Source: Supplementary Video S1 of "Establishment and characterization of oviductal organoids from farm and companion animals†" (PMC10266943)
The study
The authors grow organoids in Matrigel from epithelial cells of the distal oviduct (infundibulum/fimbriae) of cats, dogs, pigs, cows and horses, and compare their growth, structure and cell types with the native tissue.

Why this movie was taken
It is part of the functional check of ciliated cells in mature organoids (about 21 days of culture). Matrigel domes were pipetted several times to expose the apical (luminal) side of the epithelium, then held under a strung platinum harp in a chamber perfused with culture medium at room temperature (22-25 °C). Live imaging used infrared differential interference contrast; the image is greyscale, with no stain or fluorescent marker and no treatment comparison. Single panel, 150 frames, 512 by 512 pixels, no printed clock or scale bar. Recordings were made from equine and porcine organoids; which species this file shows is not stated. Frame interval, playback speed and scale are not given.

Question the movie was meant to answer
Do the cilia of these organoids move, and if so, how, and does the surrounding fluid or debris move with them?

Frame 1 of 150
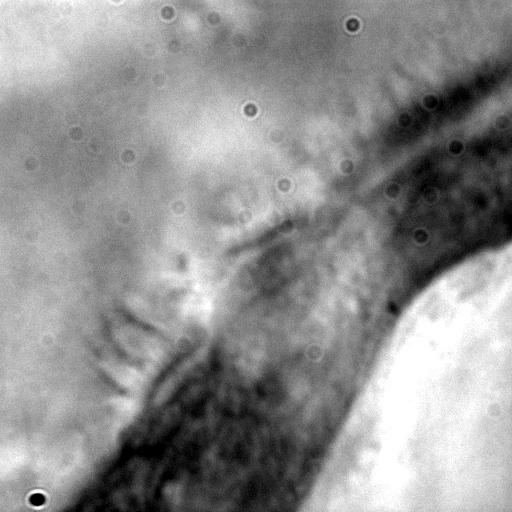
This is a folded-open strip of oviductal epithelium, seen side-on and unstained, with contrast coming only from refractive-index gradients. Its apical surface, which faced the closed organoid lumen before pipetting, now borders open medium and carries tufts of cilia. The opposite edge is smooth and hairless, so it is probably the basal side that rested against Matrigel. In the native infundibulum, multiciliated cells sit among secretory cells. Dynein motors slide the microtubule doublets of each axoneme, bending the cilium in an ATP-driven power and recovery stroke, and coordinated beating helps carry the egg complex and fluid toward the uterus. The movie asks whether cilia built in culture have this machinery working, and whether it moves nearby fluid or debris.

At this instant, one cell group bears long, separate, curved cilia or ciliary bundles fanning into the medium, and farther along the epithelium a fainter, shorter-looking fringe projects from the same face. Between them the border looks largely bare, which could mean secretory cells or cilia out of focus. The differing curvatures would suit cilia caught at different stroke phases, but a still cannot separate beating from resting bends. A small dark body just off the surface may be debris or a cilium tip, and could reveal flow if it moves.

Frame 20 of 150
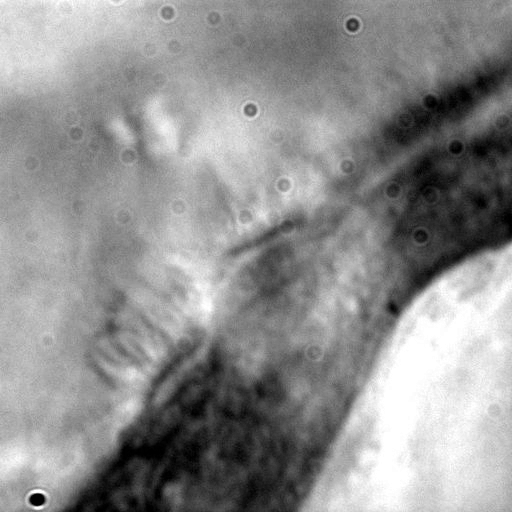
The cilia are beating actively, so these cultured cells have working axonemes. The long cilia keep changing angle and curvature from frame to frame, while the epithelial border and cell bodies stay put. Dynein-driven bending explains this better than drift or tissue movement. The stretch I called largely bare is ciliated too: slender shafts repeatedly rise from it and fade, probably as they swing through the focal plane. Neighbouring cilia hold different bends at the same instant, so they are out of phase, but a travelling metachronal wave isn't established, nor can beat frequency be read without the frame interval.

A refractile, two-lobed clump, probably shed cells or debris, drifts obliquely toward and along the ciliated face, covering more distance in the later half. That would suit flow drawn in by the cilia, though bath perfusion could also carry it. The small dark body has left its original position, so it was not fixed there; its identity remains unclear. The sharp ringed spots are stationary optical dust, not flow tracers.

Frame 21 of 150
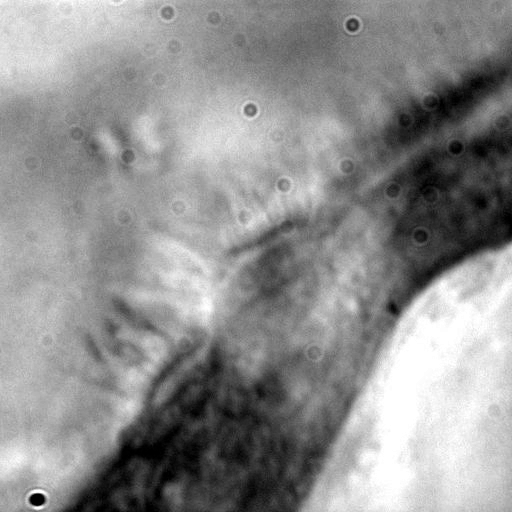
The cilia go on beating, and one frame interval is long enough for a large change of posture. In the long tuft, the curved shafts that looped side by side are replaced by straighter, separate segments, and a pale arc sharpens over its upper edge. On the middle stretch, the lone slanting shaft gives way to a short, ragged fringe. The apical border beneath holds still, so the force is bending axonemes rather than moving cells. Such big jumps suggest each beat is sampled only coarsely, so power and recovery strokes can't be assigned from this pair.

The two-lobed clump shifts as a unit, roughly parallel to the epithelium and toward the level of the long tuft. Fluid is therefore probably carrying it along the surface. Cilia-driven flow fits, but steady perfusion would look the same over one step.

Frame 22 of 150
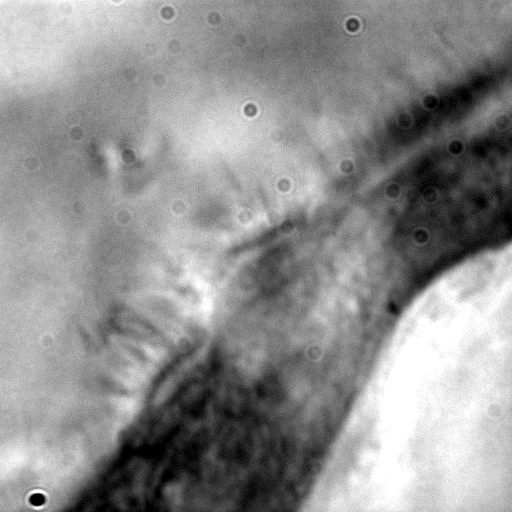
The cilia are in another part of their stroke, and the middle stretch shows the movement is repetitive: slender slanting shafts stand out again where a short, ragged fringe had replaced the earlier one. They need not be the same cilia. In the long tuft, the straight, thick segment gives way to a shaft hooked near its tip, with finer shafts alongside, and the pale arc over the upper edge breaks up. Bending along the shaft fits dynein-driven sliding within the axoneme better than passive swaying in flow, as the apical border still holds its position. Faint, fine shafts also show above the far epithelium, so ciliated cells probably occupy much of this face.

The drifting clump changes outline as well as position: one pale lobe fades and a dark patch appears beside it. It may be tumbling in sheared fluid or tilting out of focus, so my earlier "as a unit" does not extend to this step. Neither reading separates ciliary flow from perfusion.

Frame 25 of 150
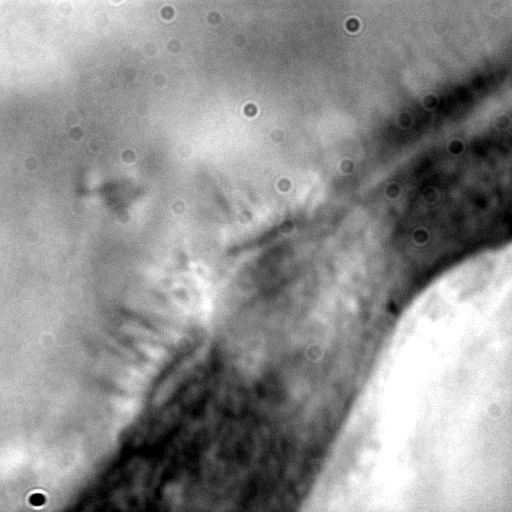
The long tuft repeats its bending cycle: its shafts lie straight and nearly parallel, then crook near their tips, then straighten again into the present row of slanting, separate cilia. With the straight and hooked postures already noted, this suggests alternation about every other frame. That fits a regular dynein-driven beat, but sampling is so coarse that a faster beat could look the same, and these may not be the same cilia each time. The cilia of the middle stretch cycle too, from slanting shafts to a low fringe, then a steep pale shaft and now a broad slanting one. In the notch between the groups, pale fanning strands give way to small dark spots, probably cilia seen nearly end-on, so some may swing out of the image plane.

The clump advances toward the level of the long tuft while changing from an elongated form to a U and then a compact body with a side projection. Tumbling now seems likelier than simple defocus, though the source of the flow stays unresolved.

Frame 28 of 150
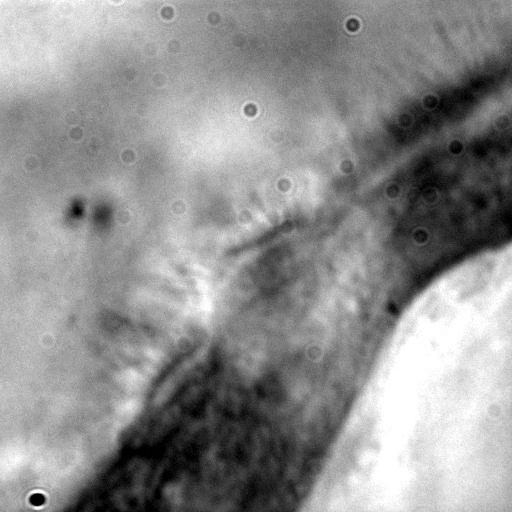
The cilia along the far epithelium swing into view as a row of long, fine, nearly parallel shafts where only faint streaks showed before, so these cells carry full-length motile cilia; the short fringe I described at the start was probably a stroke phase or focus effect. Their similar angles suggest neighbours there are closer in phase than in the long tuft, but one snapshot cannot show a travelling wave.

In the long tuft, straight shafts crook near their tips, bow and bunch together, then blur into a dark patch. The present posture is closest to that of two frames ago, so the every-other-frame alternation still fits, if loosely; a beat sampled at slightly more than two frames per apparent cycle would alternate and occasionally slip like this. The middle stretch also goes from slanting shafts to a low fringe and back. In the notch, the end-on spots become a long shaft, then pale strands with a few spots, consistent with bending in and out of the image plane.

The clump resolves into two compact bodies that travel together along the surface, probably loosely joined cells or debris turning in the flow. Perfusion remains a possible driver.

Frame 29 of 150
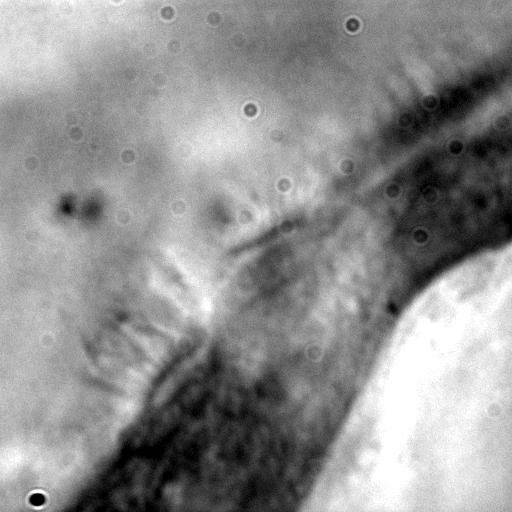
The long tuft leaves its bunched, blurred posture in one frame: its cilia fan out as separate slanting shafts, and one at the outer edge is bent near its tip. A dark spot among the tips is probably a cilium turned partly end-on. In the notch, the pale strands swing to a steeper angle and draw into two broad, roughly parallel bands, so neighbouring cilia there seem to bend together. Along the far epithelium, the fine, full-length shafts give way to a shorter, coarser row, supporting the view that its apparent length varies with stroke phase or focus. The fixed cell border again points to axonemal bending.

The two compact bodies travel together with little change of spacing, but this step takes them mostly away from the apical face, so "along the surface" does not describe it. A curved path could reflect cilia-driven recirculation; one step cannot exclude perfusion. A blurred body off the middle stretch sharpens slightly, and may be debris or ciliary tips.

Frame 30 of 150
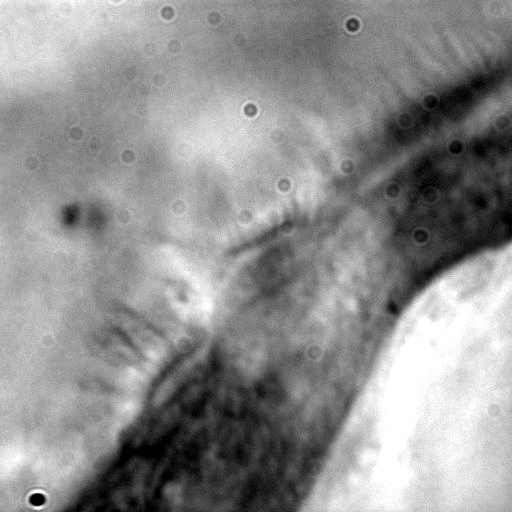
The far epithelium returns to a row of fine, full-length, nearly parallel cilia after one frame of a shorter, coarser fringe. This long-short-long sequence fits a repeating dynein-driven beat with neighbours near the same phase, though coarse sampling could hide a faster rhythm. In the notch, the two broad bands give way to a pale curved arc around a small dark spot, so that group has probably swung partly end-on. The long tuft loses its bent outer cilium and dark tip spot, and now shows a few distinct slanting shafts, while a low fringe lines the middle stretch. The apical border stays fixed.

The paired bodies reverse course, moving a short way back toward the long tuft, and one blurs further. Back-and-forth drift suits fluid pushed by ciliary strokes better than perfusion alone, but a single reversal is weak evidence. The blurred body off the middle stretch has nearly vanished, so it was probably ciliary tips or debris leaving focus.

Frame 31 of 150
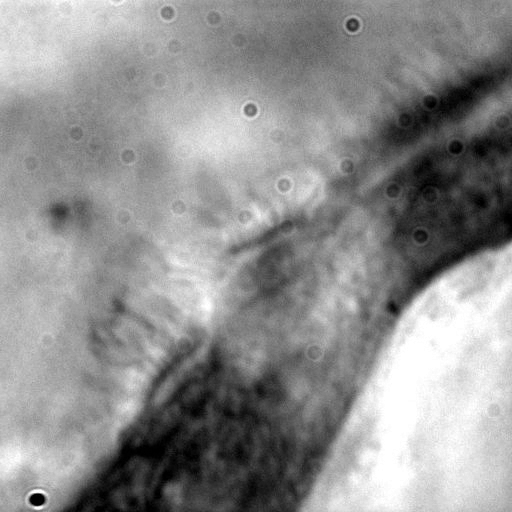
The far epithelium drops back to a shorter, blurred fringe, so its cilia have now run long-short-long-short over four frames. That strengthens the case for a regular dynein-driven beat with neighbours near the same phase, although a faster rhythm sampled coarsely would alternate the same way. The long tuft is less uniform: one shaft now ends in a dark spot, probably a tip bent partly end-on, while outer shafts curl into a loop where straight ones stood. In the notch, the pale arc and dark spot open into fine, roughly parallel strands as that group swings back toward the image plane.

The paired bodies reverse again, moving together away from the ciliated face and blurring as they leave focus. A second reversal makes pushing by ciliary strokes likelier than steady perfusion alone, though pulsatile perfusion remains possible. Off the middle stretch, a faint elongated patch shows more clearly again, favouring ciliary tips passing through focus over departing debris.

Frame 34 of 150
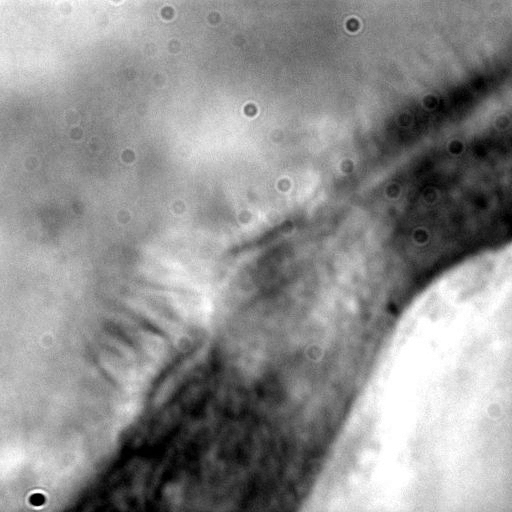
The long tuft swings between two postures on successive frames: looped or hooked tips, straight slanting shafts, hooked tips around a dark patch, then straight shafts again. The every-other-frame alternation is now clear for this stretch, though coarse sampling can still disguise the true rate. The notch group does not follow it: its fine strands give way to bands and a dark spot, then an arc and spot, and strands reappear only now, three frames on, in a somewhat different arrangement. Neighbouring ciliated cells may therefore beat at different frequencies, which would limit a shared metachronal rhythm here.

The paired bodies lose one member from view; the other moves toward the tuft as its cilia straighten, retreats as they hook, then fades out of focus. Each retreat is longer than the return before it, so the body swings back and forth while still gaining ground along the face and away from it. That swing, in step with the tuft as in the last two reversals, favours fluid pushed by ciliary strokes over steady perfusion, though only for a few cycles; the net gain could have either source.

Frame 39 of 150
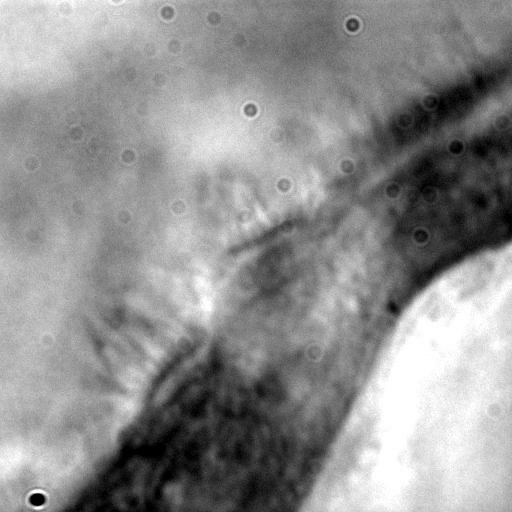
The long tuft keeps its alternation from frame to frame. Its cilia show dark, probably end-on or hooked tips, bend into crooked forms, darken at the tips again, straighten into slanting shafts, and now fan out with a dark tip once more. The dark-tipped posture recurs every second frame, while the frames between are extended or crooked, so the repeat is not exact; a beat sampled near two frames per apparent cycle would do this without any change in how the axonemes work. The notch group again shows fine strands after about three frames, though more softly, which supports different rhythms in neighbouring cells.

Along the far epithelium, long shafts stay visible for three successive frames before blurring, so strict long-short alternation fails there. The middle stretch rises into tall shafts, sinks to a low fringe, then fans out again.

The drifting body is now a faint, broad, out-of-focus shadow, but it is still moving, past the long tuft and out into the medium without clear reversals. Fluid therefore still carries it in one net direction. Whether cilia or perfusion drives this drift stays open.

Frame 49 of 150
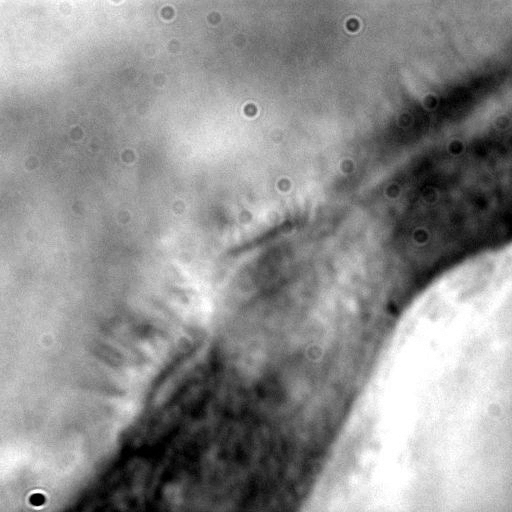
The ciliated cells sustain their beat through these ten frames with no sign of slowing or arrest, so their axonemes are probably still well supplied with ATP at room temperature. In the long tuft, the fan of cilia bends into crooked loops, extends into nearly parallel slanting shafts with dark, probably end-on tips, then drops lower and loops again. Postures two frames apart still resemble each other more than neighbouring ones do, so the tuft keeps its near every-other-frame rhythm.

The middle stretch goes from tall strands to a low fringe, rises into slender fanned shafts, and falls back to a short fringe. Its posture recurs after about three frames, so its apparent cycle is slower than my earlier near frame-by-frame alternation. Its shafts stand tall while the long tuft is already lowering, and the two sampled rhythms differ, so these cells probably beat at different frequencies rather than just out of phase. The cell borders hold still.

The blurred remnant of the clump drifts on smoothly into the medium and leaves the field of view at the end of this stretch. Net transport away from the ciliated face therefore continued, though perfusion could contribute.

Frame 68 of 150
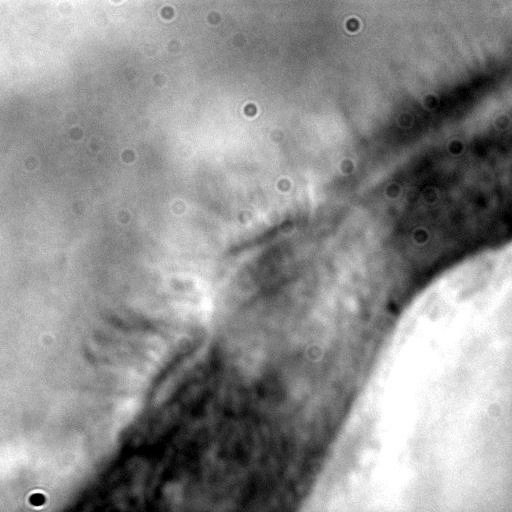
The cilia still beat at the end of this stretch, and the notch group returns to a similar posture after slightly less than three frames. At successive three-frame steps its cilia therefore drift through the cycle, from broad pale bands to slanting shafts, then a short, dark-streaked bundle, and now a small ring-like spot, probably cilia turned partly end-on. The long tuft meanwhile nearly repeats every second frame, alternating between separate slanting shafts and crooked forms with dark tips before lying in a lower, curved sheaf. Both groups are sampled by the same frames, so a common beat frequency could not give two such rhythms; neighbouring cells here probably beat at different frequencies.

The middle stretch again rises into slender leaning shafts and sinks back to a low fringe. The cell border holds still, so axonemal bending remains the source of movement.

A diffuse dark patch off the middle stretch stays in place but darkens and fades about every four frames. That rhythm favours ciliary tips passing through focus over an out-of-focus body, and it gives no measure of flow.

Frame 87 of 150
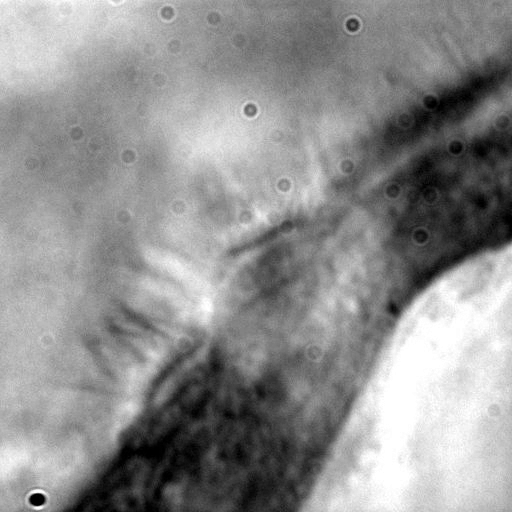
The ciliated cells keep beating, but the long tuft and notch group do not appear locked in a fixed phase. The tuft's cilia pass from a low sheaf to separate slanting shafts, curl into a loop, straighten into near-parallel rows, then show a dark, probably end-on tip before slanting again. Straight tuft shafts coincide first with broad extended bands in the notch, later with strands and dark spots. Coarse sampling cannot change which postures occur together, so each cell probably keeps its own rhythm, though similar-looking shafts may be at different stroke phases.

The notch's swings between end-on spots and long bands suggest a beat tilted out of the image plane, or a recovery stroke sweeping sideways, as known for other motile cilia.

The diffuse dark patch off the middle stretch sharpens, fades and returns near the same place, favouring ciliary tips over a drifting body; it therefore remains uninformative about flow.

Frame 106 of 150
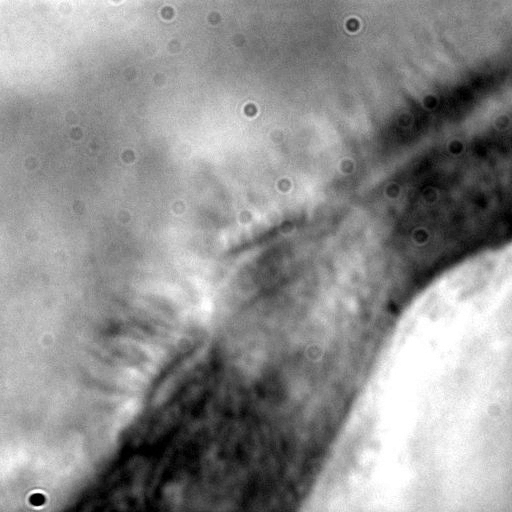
The ciliated cells keep beating without visible slowing, and the notch group runs through a recognisable loop of postures several times. Its long pale bands condense around small dark, probably end-on spots and extend again into bright bands, returning about every three frames, before shortening into the present low arch. This swing out of and back into the image plane supports the tilted or sideways-sweeping stroke suggested earlier. Coarse sampling may hide further strokes between frames, so a loop cannot be counted as one beat.

The long tuft alternates nearly every second frame between slanting shafts and shafts with dark tips, and now bunches into curved bends. Both groups lie extended together at times, but their rhythms differ, so such matches are passing ones.

Along the middle stretch, tall strands give way to a low, evenly beaded fringe just above the fixed apical border. The beads are probably ciliary bundles near their anchored bases, with their outer lengths bent or out of focus. The nearby dark patch again darkens and fades in place, and no drifting body reports flow.

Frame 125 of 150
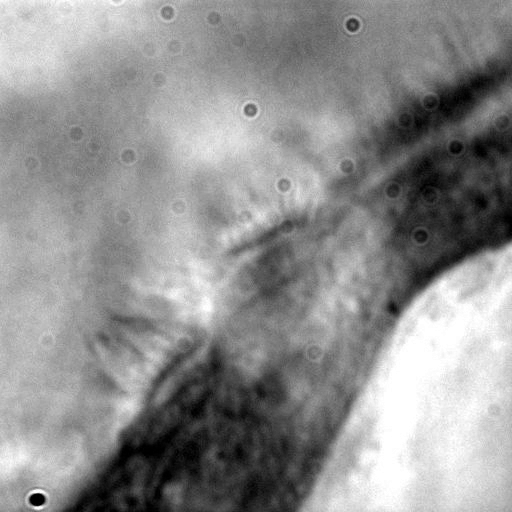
The ciliated cells keep up their beat, and the long tuft and notch group look matched in some frames without sharing a rhythm. The notch condenses to small dark, probably end-on spots every two or three frames, with broad pale bands between, while the tuft's tips curl or darken on every second frame, in one case into a clear hook. A notch spot therefore coincides with curled tuft tips once and with extended tuft shafts three frames later. This supports each group keeping its own beat frequency. In the zebrafish nose, too, ciliary beat frequency is patchy, limiting synchrony to local domains [PMC9940908]. Any hydrodynamic coupling between these neighbours is too weak to lock them here.

The middle stretch's beaded fringe returns in the same positions after tall, slender shafts rise and fall, supporting the reading of beads as anchored ciliary bases. The dark patch beside it stays put while changing sharpness, and no body can be followed past the cilia, so flow remains untested here.

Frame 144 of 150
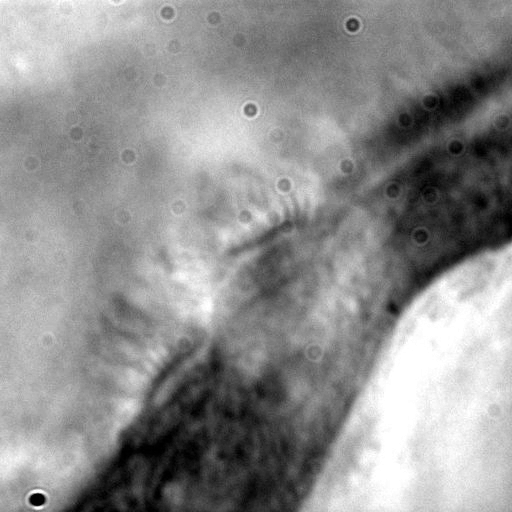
The ciliated cells are still beating near the end of the recording, and the long tuft and notch group still pass in and out of step. The notch's broad bands at times accompany slanting tuft shafts, and its condensed, arched form once coincides with dark, curled tuft tips. However, the notch also shortens while the tuft slants, and extends fine parallel strands while the tuft's tips turn dark. Such chance pairings are expected if the two groups beat at different frequencies, with the tuft still repeating nearly every second frame and the notch not.

On the middle stretch, tall leaning shafts give way to short, curved, evenly spaced ones rising from the fixed border, consistent with the beads being anchored bases. The adjacent dark patch breaks into streaks and a faint arch, favouring ciliary tips over debris.

A small refractile body, probably debris, appears far out in the medium and drifts steadily, in the same general direction the early clump took. It moves at less than half the clump's average pace near the tuft and shows no back-and-forth swing. Slower flow farther out suits fluid driven from the ciliated face, whereas flow past a passive wall should be slowest beside it. The bodies differ in time and depth, so this is only suggestive.

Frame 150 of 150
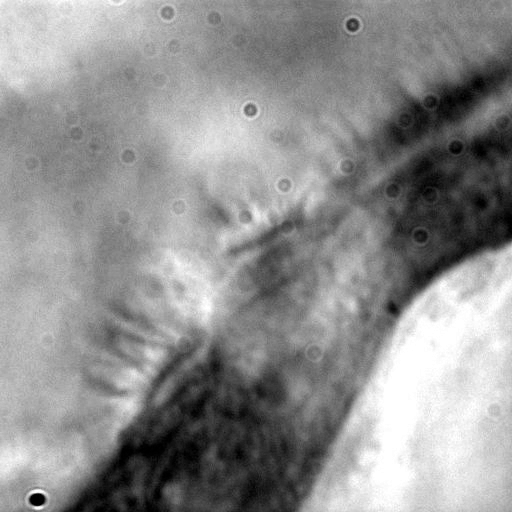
The ciliated cells are still beating in the last frames, and the groups keep different rhythms. The long tuft repeats its slanting posture every second frame, and the far epithelium's fine shafts also alternate nearly frame by frame. The notch cilia pass from an arch with a dark, probably end-on spot through bands and parallel strands to a spotted arch again, but their closest repeats lie about three frames apart. The middle stretch's dark patch darkens, fades for two frames and returns after four, in place, which makes ciliary tips the best reading of it. One set of frames could not sample a common beat frequency in these ways, so the cells are probably not phase-locked.

The distant body stays visible and continues its slow, steady drift. Across the movie, the culture-built cilia clearly bend actively and persistently, probably through dynein, without visible arrest. The early clump moved a net distance along the face while swinging back and forth, which makes ciliary pumping of nearby fluid likely. Perfusion's share, the true beat frequency and a metachronal wave remain unproven.

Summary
Multiciliated cells on the opened organoid's apical face beat their cilia throughout the recording (frames 1-150; real time unknown), while the cell border beneath stayed still. Active axonemal bending explains this best. In other motile cilia, dynein arms use ATP to slide the microtubule doublets, and the native oviduct uses this beat to help move the egg complex and fluid.

By frame 20, the long tuft and the apparently bare middle stretch were both changing posture. By frame 28, the far epithelium showed full-length cilia too. Each group kept its own sampled rhythm. The long tuft nearly repeated every second frame across the whole movie (about 2.1 frames), as did much of the far epithelium. The notch base repeated in slightly under three frames, swinging between long strands and probably end-on spots (frames 25, 87, 106, 150), and the middle stretch in about three to four. These are sampled rhythms, which may disguise faster beats. A clump, probably shed cells or debris, drifted along the face, tumbled, and passed out into the medium (frames 1-49). No group visibly stopped beating.

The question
The movie answers this partly. Whether the cilia move is clear: they bend repeatedly and persistently, shown by frames 20-22, 28-31 and 145-150. How they move is only partly shown. Bending, recurring postures and different rhythms in neighbouring groups are visible, but power and recovery strokes, true frequency and a metachronal wave are not resolved. Debris moves too. In frames 1-34 the clump travels about three times the tuft's height, mainly along the face from the far epithelium toward the long tuft. It also swings back and forth, at times in step with the tuft (frames 28-34), and its blurred remnant drifts on until about frame 49. Two bodies farther out drift slowly and steadily the same general way (about frames 130-150). Net movement is therefore shown, and ciliary pumping is its likely driver, but perfusion's share is not excluded.

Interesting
The notch cilia swing between extended strands and end-on spots (frames 25, 87, 106, 150). Their stroke may be tilted or sweep sideways, perhaps because culture leaves basal bodies imperfectly aligned. I am moderately sure of out-of-plane motion, but alignment is a guess. High-speed imaging from above, plus basal-foot electron microscopy or staining for rotational polarity, would test it.

Neighbouring groups look matched in single frames (for example frame 118) but fall out of step soon after (frame 121), because their rhythms differ through the movie. Each cell or small patch probably sets its own beat frequency, as in the zebrafish nose, where frequency patches limit synchrony to local domains [PMC9940908]. My confidence in different frequencies is fairly high, since the same frames sample every group; why they differ is unknown. Phase maps at several hundred frames per second, repeated at raised viscosity and at body temperature, would show whether coupling can lock them.

The clump near the cilia moved faster than the distant bodies and alone clearly swung back and forth. Flow that weakens away from the face suits pumping by cilia, whereas flow past a passive wall should be slowest beside it. My confidence is moderate at best, because the bodies differ in time, depth and kind. Tracking beads at set distances with perfusion stopped, with and without a dynein inhibitor, would separate ciliary flow from the bath.

